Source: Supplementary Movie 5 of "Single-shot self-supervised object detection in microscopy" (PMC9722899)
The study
The authors present LodeSTAR, a neural network that learns to locate objects in microscope images from one unlabelled image of a single object, and test it on simulated and real samples.

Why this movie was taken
It is a test on large cells with complex internal structure. The cells are Noctiluca scintillans, single-celled dinoflagellate plankton (400–1500 µm), isolated from the Swedish west coast and fed the alga Dunaliella tertiolecta. No genetic change, drug or stain is described. They are imaged in grey with an inline holographic microscope (632 nm LED, 8 ms exposure, recorded at 10 frames per second), so bright and dark rings around objects are diffraction fringes. Green crosses are the positions given by the software, trained on one 150 × 150 pixel crop of one cell. The supplement says a score map is also shown, but the two frames seen have only the panel labelled "Detections". The printed clock runs from 32.00 to 39.60 s, about 0.2 s per frame; some frames may be repeats. No scale bar.

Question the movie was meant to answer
Where does the software place its mark on each cell, and how does that position behave as the cells move?

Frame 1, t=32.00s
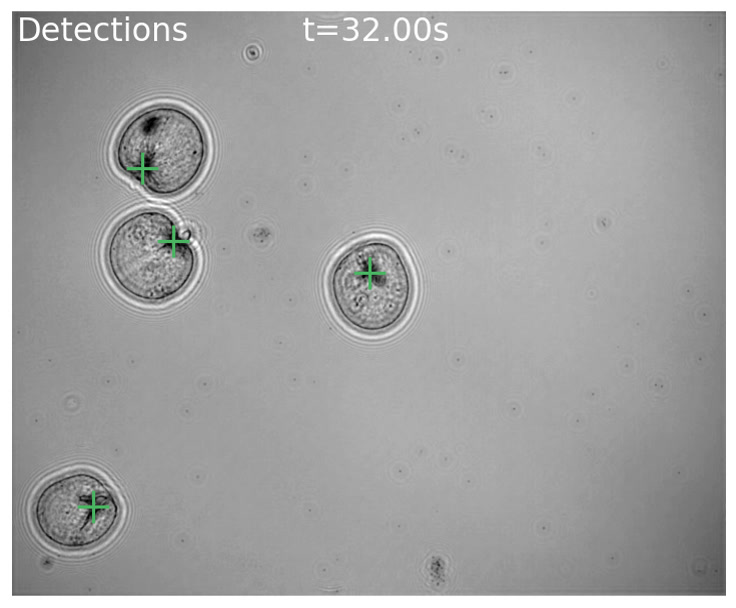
Four *Noctiluca scintillans* cells are in view, each a single giant dinoflagellate built mostly around a fluid-filled vacuole. In this species, most cytoplasm and the nucleus gather at the cell mouth, in a groove on one side, and thin cytoplasmic strands run from there to the cell periphery, carrying organelles and food vacuoles. From other work, the cell does not swim effectively: light ions in the vacuole keep it buoyant, and a slow, sticky tentacle beside the mouth brings in prey.

All four cells are rounded, with intact outlines. Three show dense material near one edge; in the fourth, the isolated cell near mid-field, it lies further inside the outline, probably because the mouth side is tilted toward or away from us. In the close pair, the dense mass sits at an indentation, with strands fanning inward, and the lower cell carries a small curl there, probably its tentacle. The upper cell's second dark patch may be a food vacuole holding *Dunaliella*. Their closeness alone does not show that the pair are division sisters.

The software marks this dense region rather than each cell's geometric centre, so the test is whether the mark stays with it as cells drift or turn. One frame cannot show motion.

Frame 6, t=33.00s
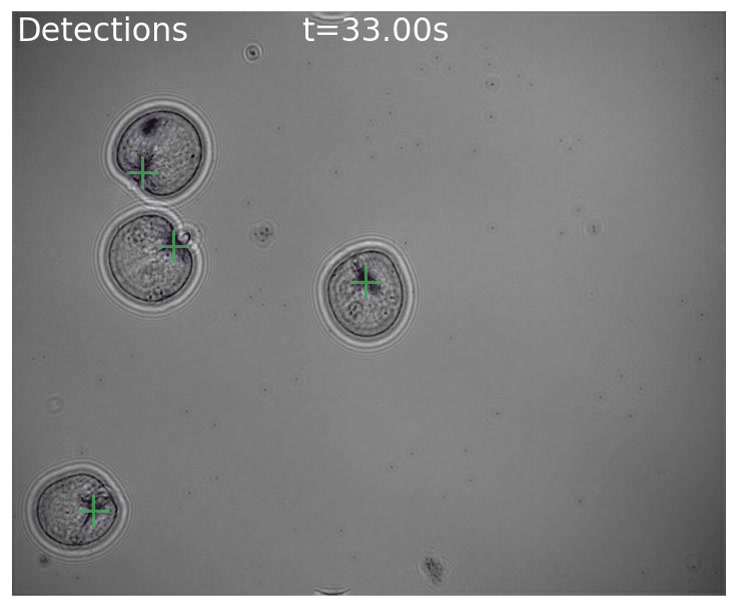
The cells are being carried rather than propelling themselves. The isolated *Noctiluca* moves smoothly by about 8% of its width, while the close pair shifts only slightly and the lowest cell stays nearly in place. Fixed dust does not move, so this is not stage drift; uneven, slow flow or different buoyancy or depth could explain it. The isolated cell's dense mass travels with its outline, and the pair keeps its spacing, the probable tentacle still curled.

The lowest cell, though, is active at its mouth. A thin dark line stands out from the mouth toward the cell edge at 32.2–32.4 s and is gone by 32.8 s, while the rest of the cell is unchanged and hardly turns. That is too local and fast for a roll, so it is probably a tentacle or flagellum sweeping past; in this species the tentacle is contractile (PMC12114471).

Some small specks hold straight paths in their own directions, one crossing about a tenth of a cell width every 0.2 s, while others stay put, as swimming *Dunaliella* among stuck particles would.

The marks stay on the dense regions, but move only in steps of about 5% of a cell width, so the lowest cell's mark hops while the cell does not. The final dimming is field-wide, not a pigment change. A curved fringe at the upper edge may be another cell arriving.

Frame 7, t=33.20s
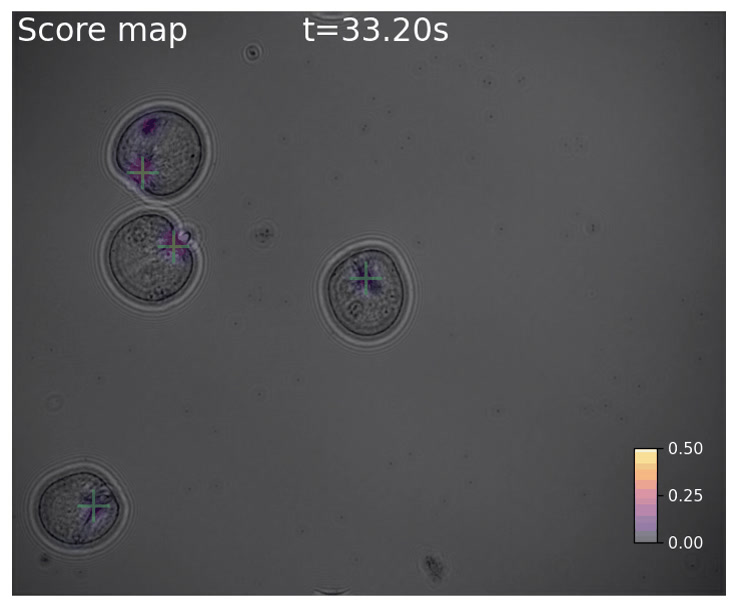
The lowest *Noctiluca*, nearly still until now, starts to slide, by about 3% of its width in 0.2 s. The isolated cell moves about 1% and the pair even less, holding its spacing with the probable tentacle still curled. The lowest cell glides with its outline unchanged, which fits passive drift. What is also new is the score map, which shows the software's response rather than anything the cells emit. It picks out the dense cytoplasm near each mouth, where strands converge, while the vacuole, outline and small specks score close to zero. Probably this crowded, strongly scattering region looks most distinctive from cell to cell.

In the upper cell, the second dark patch also scores but gets no mark of its own, so dense contents alone can draw a response. The isolated and lowest cells score more weakly, and their marks shift by one fixed step, more than their outlines move.

The dimming noted earlier is the display fading into this map. The upper-edge fringe has a counterpart directly opposite; that could be a wrap-around echo from hologram processing, so a cell just beyond the edge remains possible.

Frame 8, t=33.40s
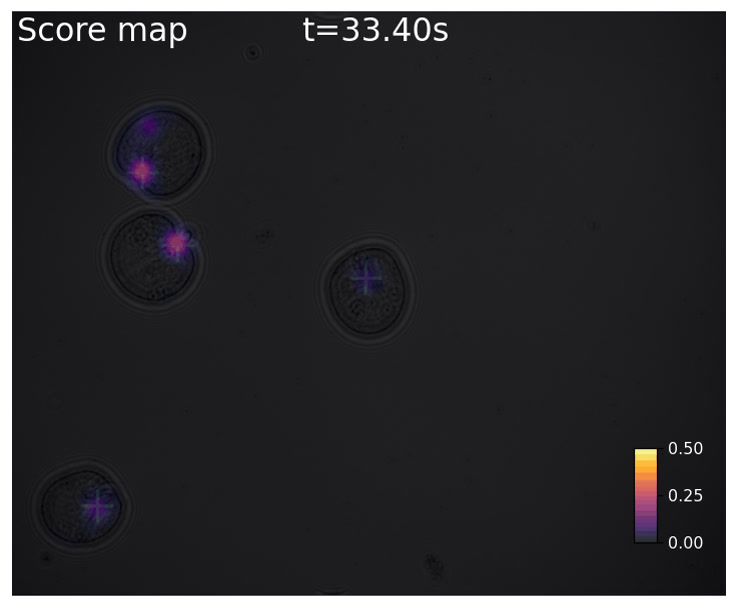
The *Noctiluca* cells still show only passive drift. The lowest cell keeps sliding and speeds up slightly, by about 4% of its width in 0.2 s, with its mark still on the dense region. The isolated cell shifts about 2–3%, the pair's lower member less, and the upper member hardly moves. All keep their shape, and the pair's probable tentacle stays curled, so no swimming or feeding stroke is evident over 0.2 s.

The stronger score signal is the display finishing its fade (the scale intensifies too), not a change in the cytoplasm. It now separates the cells clearly. The pair's dense regions near the mouth give compact peaks, visibly stronger than those in the other two cells; exact values cannot be read while the brightfield still shows through. Probably the pair present the mouth more side-on, so the converging strands form a clearer landmark; differing focus or contents could do the same. The upper cell's possible food vacuole stays a fainter second peak, without a mark.

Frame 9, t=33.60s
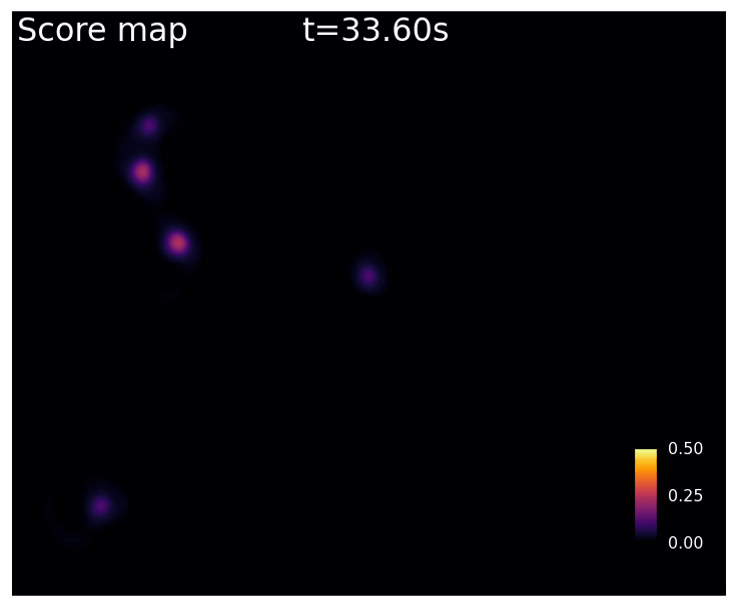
Each *Noctiluca* still yields one leading peak where its dense cytoplasm was last seen, so the internal landmark has evidently kept its place over 0.2 s. The brightfield view is now hidden, so shape, tentacle and feeding cannot be judged. The lowest and isolated cells' peaks shift by only about 3–4% of a cell width and the pair's by less; without outlines, drift cannot be separated from detection error in a single step.

The unblended map shows lesser responses. In the upper cell, a faint crescent joins the mouth-side peak to the possible food vacuole, probably following cytoplasm around that side of the vacuole, while the opposite side stays near zero. The lower cell has a trace near its granular patch away from the mouth, and the lowest cell a weak arc along its far rim, perhaps an edge response.

All four leading peaks are compact. The pair's mouth regions score about 0.23, twice the 0.11 of the isolated and lowest cells and of the upper cell's possible food vacuole.

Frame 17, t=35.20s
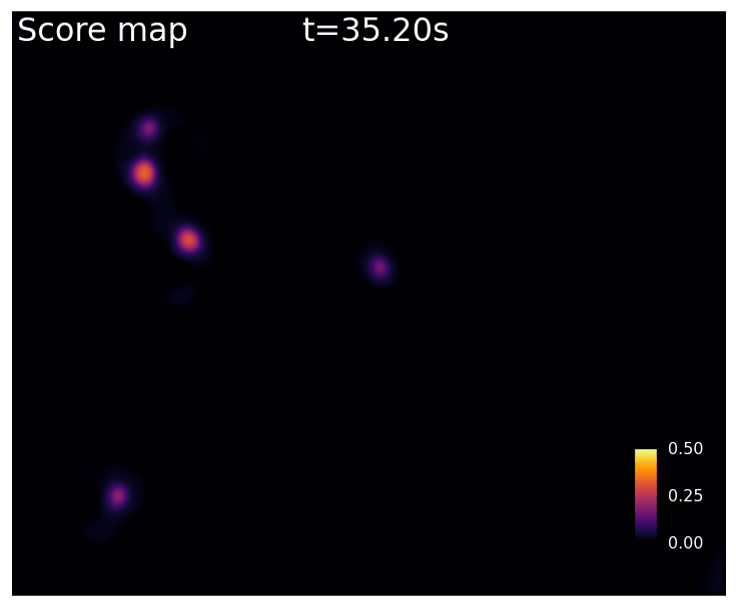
The *Noctiluca* keep drifting, and each dense mouth region keeps a single leading peak through the move. Over 1.6 s the lowest cell's peak advances by about a quarter of a cell width, the isolated cell's by about a sixth and the pair's lower member by about an eighth, well beyond detection error. The drift is not steady: around 34.6–35.0 s these three peaks slow together, the upper cell's small advance briefly reverses, and all move on again by 35.2 s. Cells far apart changing pace at once is what a shared, pulsing flow would do, and hard to explain by separate active movement. The upper cell, which hardly moves overall, probably sits in slower water.

In the lower member, the mouth peak and the faint patch opposite move together with almost unchanged spacing and direction, so the cell probably slides past its neighbour without much turning. The two mouth regions stay equally far apart. In the lowest cell the weak rim response shifts around the peak, perhaps a slight turn, perhaps changing edge response.

Scores end higher but flicker along the way, including a brief dip in the isolated cell, so they do not show denser cytoplasm. The faint bridge across the pair does not prove a physical connection. A weak response at the far corner could be an object entering or an edge effect.

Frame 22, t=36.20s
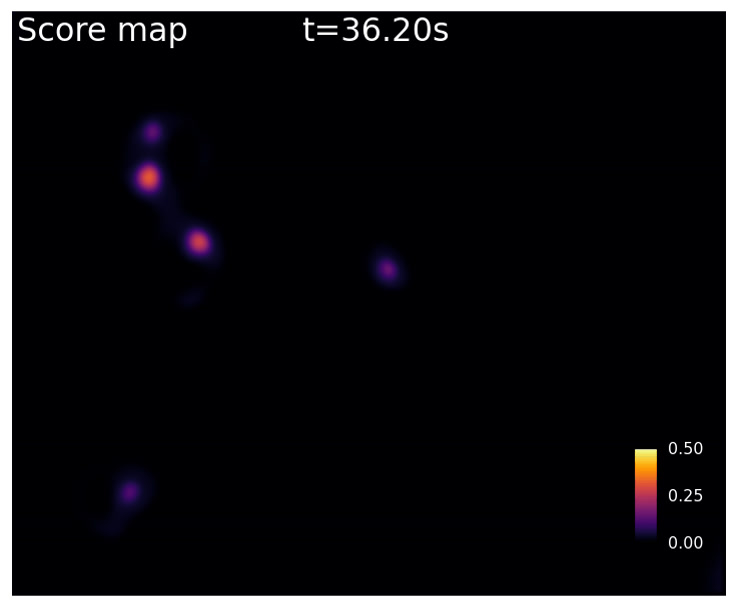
The upper *Noctiluca*, almost still until now, has begun to drift. Its mouth peak and possible food-vacuole peak move together by about 7% of a cell width, mostly in the second half of this 1 s interval, with spacing and direction almost unchanged. So the cell probably slides as one body, its contents fixed relative to each other, as the flow reaches it more strongly; release from a light attachment cannot be excluded.

Its neighbour also speeds up, moving about 12%, while the isolated and lowest cells keep roughly their earlier pace. That fits passive transport in a flow that strengthens locally around the pair, better than swimming, which this species lacks. The lower member still outpaces its partner, so the line between their mouths swings by a few degrees: the two slide past each other rather than moving as a rigid doublet.

Scores flicker, and the lowest cell's ends weaker, without losing its leading peak. The far-corner response has barely moved as the cells drift, favouring an edge effect.

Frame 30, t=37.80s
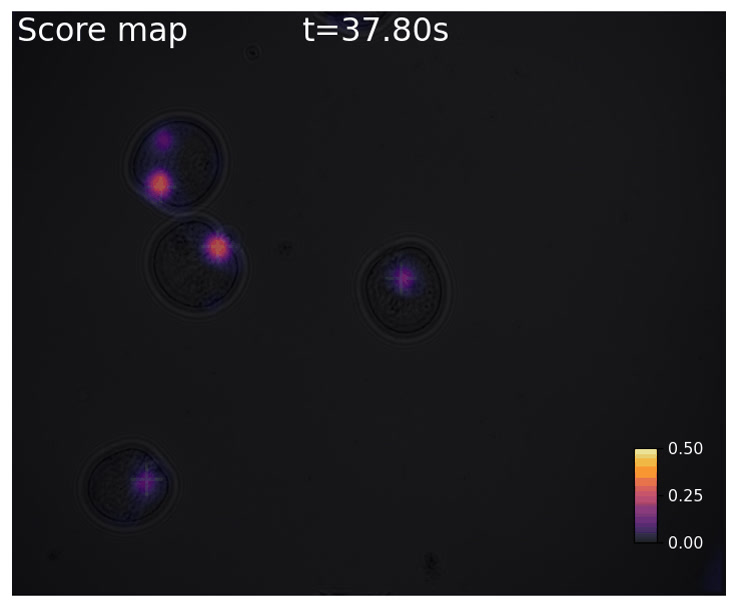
The pair's drift slows while all four *Noctiluca* keep moving, as expected if a local surge of flow around the pair is easing. Over 1.6 s the upper cell travels about 15% of a cell width and the other three 20–25%. Both pair members cover most of their distance in the first half, while the lowest cell keeps a steady pace. Its path angles toward the others' rather than paralleling them, so the flow is probably curved or converging.

As the brightfield returns, the leading peaks lie within intact, rounded outlines, confirming that whole cells were carried. In the upper cell, the mouth region and possible food vacuole again move together. The line joining the pair's mouths swings about another 5°, and their outlines still lie close but distinct. The tentacle cannot be judged beneath the overlay.

A dark, curved body with a weak score now shows at the upper edge, where only a fringe was seen before. It is probably a fifth *Noctiluca* arriving, though an edge artefact remains possible.

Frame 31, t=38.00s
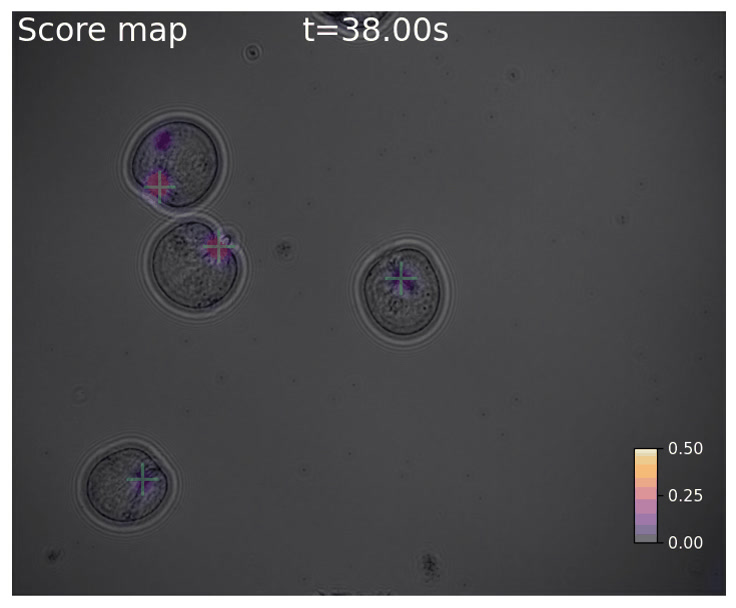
The *Noctiluca* cells have kept their main internal layout through several seconds of drift. With the brightfield clearer, the lower cell of the pair again shows its probable tentacle as a small curl beside the mouth indentation, much as before the view was hidden. No feeding stroke is seen, though one could have come and gone unseen. The mark sits just inside that curl, on the dense cytoplasm, and the faint response opposite matches a patch of dark granules along the far rim. The possible food vacuole in the upper cell keeps its place relative to the mouth.

Over these 0.2 s the sideways drift reverses. The isolated cell moves back by about 3% of its width and the others by roughly 1–2%, all toward the side they came from. A shared reversal points to the water turning back rather than to the cells acting separately, though the fading overlay makes the pair's shift less certain. The paler scores are display fading.

The dark body at the upper edge shows a curved rim and fringes, favouring a fifth cell cut off by the frame. It has no mark, probably because too little of the cell is in view.

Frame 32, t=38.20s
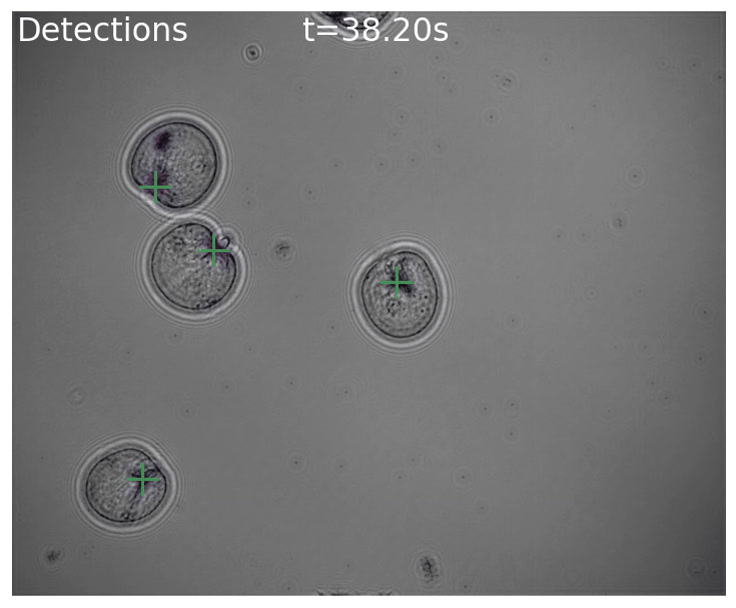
The *Noctiluca* cells keep moving back the way they came: in 0.2 s the isolated cell goes about 4% of its width and the pair and lowest cell 1–2%, all with the same sideways direction. Such a shared return fits flow that has turned back, not four cells acting alone.

With the score overlay almost gone, the pair's cytoplasm looks undisturbed; strands still fan inward from the lower mouth, and the probable tentacle is still curled. The isolated cell differs. Beside its dense mass a short dark rod with a bent tip now stands toward the cell edge, a structure not seen there when the brightfield was last clear. Since this cell probably turns its mouth toward or away from us, the rod is probably its tentacle, though a flagellum or fold remains possible.

The pair's marks move by about one fixed step of 5% of a cell width, farther than their outlines but still within the mouth region.

A few specks beside the isolated cell seem to move in different directions by up to a tenth of a cell width, which fits individually swimming *Dunaliella*, though matching them is uncertain.

The cell at the upper edge extends slightly further in. The fringe opposite may be its wrap-around echo from hologram processing.

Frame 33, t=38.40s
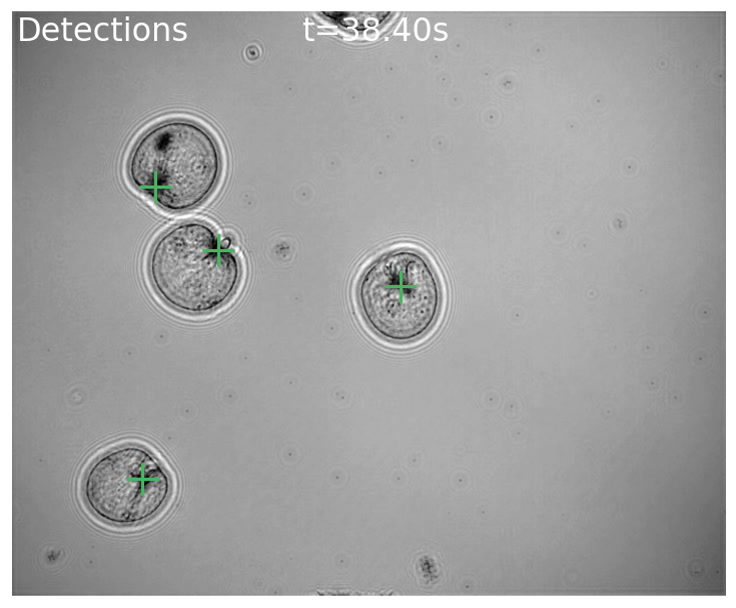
The isolated *Noctiluca* is moving a structure at its mouth while all four cells barely drift. The bent rod beside its dense mass swings outward by about 5% of a cell width in 0.2 s and now looks like a hook clear of the mass, while the outline moves only about 1%. The cell hardly turns, so the rod moves by itself. A tentacle seen nearly end-on over the cell is the likeliest reading: from other work, it is contractile and can bring its tip close to the mouth (PMC12114471). In the lowest cell, a short dark line also shows again beside the mouth.

The pair stays quiet. With the overlay gone, the upper cell's mouth region and possible food vacuole both remain clearly dark, so the score followed real dense contents. The lower member's probable tentacle stays curled and travels with its cell. The backward drift has almost stopped.

The marks on the pair's lower member and the isolated cell step about 6%, well beyond their outlines, while the other two hardly move, as expected if marks can only take spaced positions.

Several specks shift up to a tenth of a cell width in differing directions while others and the debris clumps hardly move, which one shared flow would not do. Swimming *Dunaliella* among stuck particles is likely.

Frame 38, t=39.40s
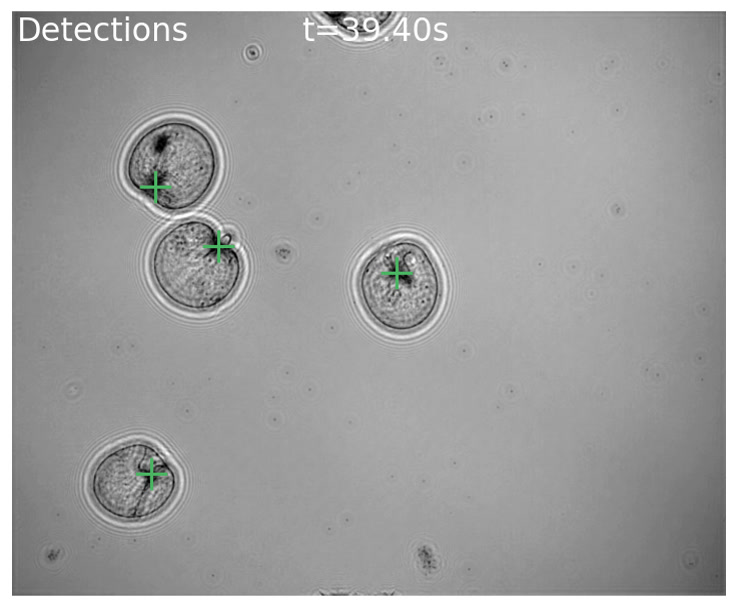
Two *Noctiluca* now clearly move parts at their mouths while all four are carried. In the isolated cell, the hooked rod swings back by about a tenth of a cell width within 0.2 s (by 38.6 s), stands near the dense mass, then leans out again by 39.4 s with a round, bright-centred tip. That tip resembles in size and look the curled tentacle of the pair's lower cell, so this is probably a tentacle sweeping. In the lowest cell, a thin line rises from the mouth at 38.6 s, crosses the cell outline at 38.8 s and changes its slant by 39.4 s; a tentacle or flagellum fits better than a strand being built. The darker line below its mouth persists and may be an internal support or fold. The rest of each cell hardly turns. No prey capture is seen, and the pair's curled tentacle does not move.

Over this 1 s the isolated and lowest cells travel about 10–11% of their width, the isolated one mostly early, and the pair about 3%, its members in opposite sideways directions. One distant debris clump moves nearly as far as the isolated cell and in the same direction, which favours flow; the clump beside the lowest cell hardly moves, so the flow differs with place or depth.

The marks remain on the dense regions in discrete steps, and the upper cell's stays put while its outline shifts about 3%.

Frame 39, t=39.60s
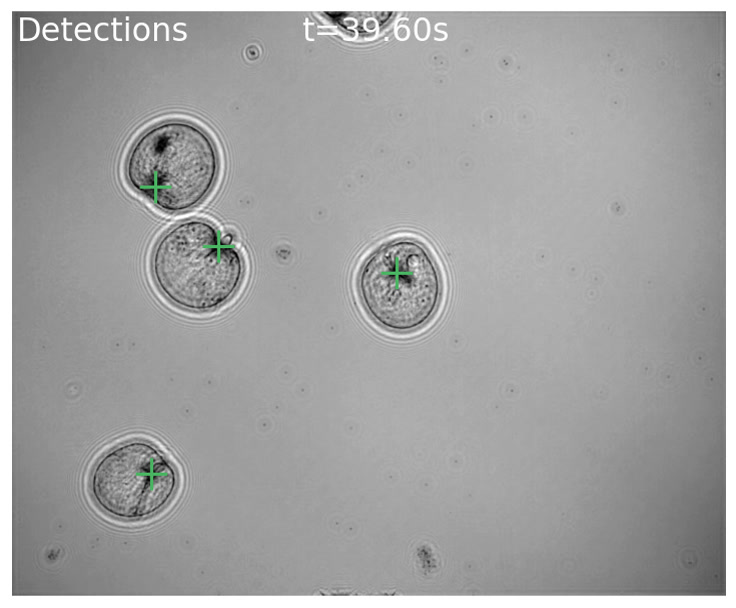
The *Noctiluca* cells barely drift over this last 0.2 s, but the two active mouths keep moving. In the isolated cell, the hooked rod and its bright-centred tip swing further out from the dense mass by about 3–4% of a cell width while the outline stays put, continuing the sweep and bringing the rod back to about where it was at 38.4 s. One out-and-back swing therefore took a little over 1 s. The round body is probably the curled tip of a tentacle rather than a vacuole inside the cell, though the view cannot prove it. In the lowest cell, the thin line above the mouth disappears while the darker line below it remains. That speed fits a moving tentacle or flagellum leaving the view; a slight turn of the cell may contribute.

The pair's lower member slides about 1%, its probable tentacle still curled. Specks between the cells again move up to about 10% of a cell width in differing directions, consistent with swimming *Dunaliella*.

All four marks stay exactly in place despite these small shifts, supporting coarse sampling: they follow the dense mouth region, not every fine movement.

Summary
Noctiluca scintillans* is a giant cell built around a buoyant vacuole. From other work, its dense cytoplasm gathers at the mouth, and strands reach from there to the periphery. Here four intact cells were carried unequally, probably by slow, uneven flow. The isolated cell moved first (32–33 s) and the lowest joined at about 33.2 s. The moving cells slowed together at about 34.6–35.0 s, the pair sped up around 36.2 s, and at about 38 s all turned back briefly together. Net travel by 39.6 s was roughly 20% of a cell width for the upper cell, a third for the isolated cell, 50% for the pair's lower member and 80% for the lowest. Two cells were active at the mouth. The isolated cell swung a hooked rod, probably its tentacle, out and back in a little over 1 s (38.4–39.6 s), and the lowest cell showed a thin line that came and went within a few tenths of a second (32.2–32.8 and 38.4–39.6 s). The pair's lower member kept its tentacle curled whenever visible. No prey capture was seen. The hidden brightfield (about 33.6–37.6 s) leaves a gap. By 38 s a probable fifth cell showed at the upper edge. Small specks moved in differing directions, probably swimming *Dunaliella*.

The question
The movie answers clearly where the mark goes, and partly how it behaves. At 32.00, 38.20 and 39.60 s, each of the four whole cells carries one mark on dense cytoplasm at or near the mouth, not at its geometric centre. The offset is about 60–65% of the radius in the pair, 45% in the lowest cell and 30–35% in the isolated cell. These offsets change little from 32.00 to 39.60 s, so marks travel with drifting cells. They move in fixed steps of about 5% of a cell width, so they stay put or jump when the outline moves smoothly; most of the short-term jitter is this coarse sampling. Score peaks move more smoothly and show the same landmark, plus an unmarked second peak. The sweeping mouth structures did not pull the marks away. In Supplementary Movie 6, the same recording is marked on whole cells, so the landmark also reflects how the software was trained. No cell turned more than about 10°, so large rotation remains untested.

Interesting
First, two cells moved something at the mouth while the close pair did not. When each cell is held still for comparison, the change is strongest at the mouth. In this species, the tentacle and mouth contain contractile fibres (PMC12114471), so searching or feeding movement is likely; a flagellum is an alternative, especially in the lowest cell. Confidence is high that the structures moved, moderate that the isolated cell's is a tentacle, low for the lowest cell. Faster, higher-magnification imaging with and without prey would test it.

Second, the close pair swung about 20° around each other while their centres stayed about 1.1–1.2 cell widths apart. The lower member turned about 9° in the same sense and the upper hardly at all, so they are not a rigid doublet. Mucus or another unseen link might hold them, but flow alone could do this. Confidence is low to moderate. Longer tracking, gentle shear and a mucus stain would test it.

Third, the lowest cell moved about 80% of its width, while a debris clump near it moved only about 10%. Buoyant cells may ride in a faster layer above settled debris; shared slowing and reversal across the cells favour flow over active movement. Confidence in the mismatch is high, in the cause low to moderate. Tracer beads at several depths, compared with fixed cells, would test it.

